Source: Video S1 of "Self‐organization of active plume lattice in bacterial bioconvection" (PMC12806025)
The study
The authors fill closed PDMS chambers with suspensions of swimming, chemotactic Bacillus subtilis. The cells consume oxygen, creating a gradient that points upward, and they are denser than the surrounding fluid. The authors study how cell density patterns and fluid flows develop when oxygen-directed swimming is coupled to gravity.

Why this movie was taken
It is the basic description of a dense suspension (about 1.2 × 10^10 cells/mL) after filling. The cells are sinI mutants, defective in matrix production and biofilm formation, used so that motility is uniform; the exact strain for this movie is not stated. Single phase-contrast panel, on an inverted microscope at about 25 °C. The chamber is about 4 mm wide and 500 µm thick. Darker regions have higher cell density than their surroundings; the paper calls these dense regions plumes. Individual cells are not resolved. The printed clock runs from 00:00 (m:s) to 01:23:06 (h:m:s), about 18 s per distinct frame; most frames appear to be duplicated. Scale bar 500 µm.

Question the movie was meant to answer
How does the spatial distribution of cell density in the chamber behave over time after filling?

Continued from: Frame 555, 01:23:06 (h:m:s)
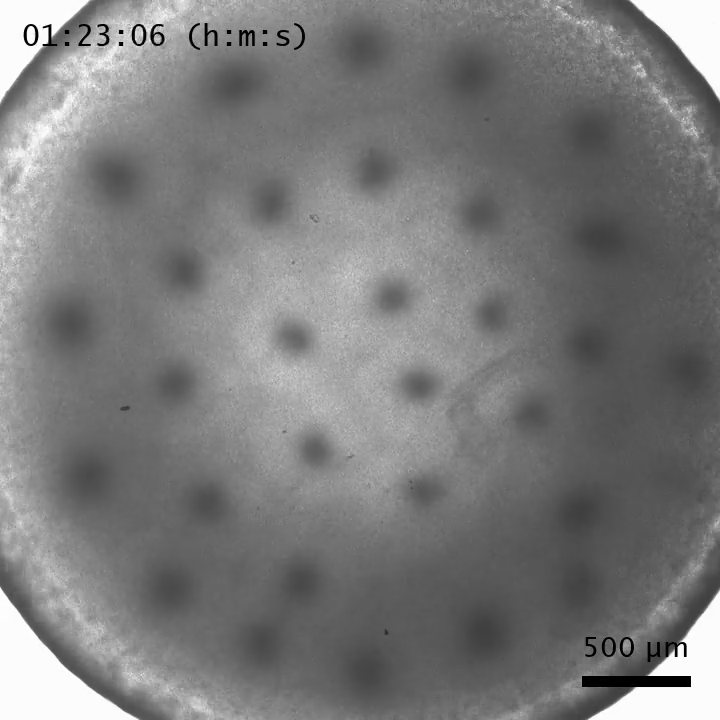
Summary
Respiring *B. subtilis* deplete oxygen and swim up the gradient they create. Because they are denser than the fluid, the heavy upper layer they build should overturn, with cells sinking in plumes and swimming back up. The movie shows the density pattern; flow, oxygen and swimming are inferred.

At 00:00 the suspension was already patterned, with irregular, partly joined plumes about 250–300 µm apart. Over the first five minutes these became separate, rounded columns with little change in number or spacing. Coarsening then ran throughout, first at the rim, from about 21:00 also in the centre: roughly 130 plumes in view at 10:30, 110 at 21:00, 70 at 36:36, 55 at 45:36, 42 at 01:01:12 and 30 at 01:19:12. Neighbours merged from the start, while newcomers in gaps were captured or survived; later, rim plumes also faded and columns drifted, some probably out of the imaged field. Columns also became longer-lived, from a few minutes early on to tens of minutes near the wall. By 01:23:06 about 30 plumes persisted, with births roughly balancing losses. Outer plumes widened more than central ones.

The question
After filling, cell density does not settle into a fixed or uniform distribution. It stays concentrated in discrete plumes whose pattern first becomes more regular, then coarsens slowly as they merge, fade, drift and are replaced. The movie answers this clearly for the pattern: 00:00 shows the irregular start, 31:30 the fine centre and coarse rim, 45:36 and 01:01:12 the falling number with continuing mergers, and 01:23:06 the sparse array. It answers only partly whether a steady state is reached, since the count levels off just for the last four minutes. Coarsening is not inevitable in this system: in the authors' companion movie of a more dilute suspension, plumes appear after about 23 minutes, first near the wall, and then largely keep their places. Why spacing grows here, and how cells are distributed in depth, remain unresolved.

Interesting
1. Spacing and width separate. From 31:30 to the end, central spacing grows by about 60% (roughly 300 to 485 µm) while central plume width grows by only about 15%; outer plumes widen by about a third. Respiration or swimming may change how fast the upper layer reloads without much changing column width. The observation is fairly sure, the cause is not. Tracking swimming speed and dissolved oxygen alongside spacing would test it.

2. The outer suspension darkens on all sides while the centre brightens, and a bright, granular band grows against the wall from about half an hour. Oxygen entering through the PDMS wall could draw cells outward. I am fairly sure of the change, because fixed uneven lighting could not produce it, but unsure of migration, since phase-contrast brightness does not measure cell number. Sealing the wall against gas and imaging fluorescent cells would test it.

3. A faint line between the centre and the darker side, visible by about 39 minutes, stays in place and gains curved streaks by 01:23:06, while plumes move around it. It could be cells or debris collecting on a surface, notable in a matrix-defective mutant, or merely an optical or chamber defect. Confidence is low. Focusing through the depth, membrane staining and a cell-free control would help.

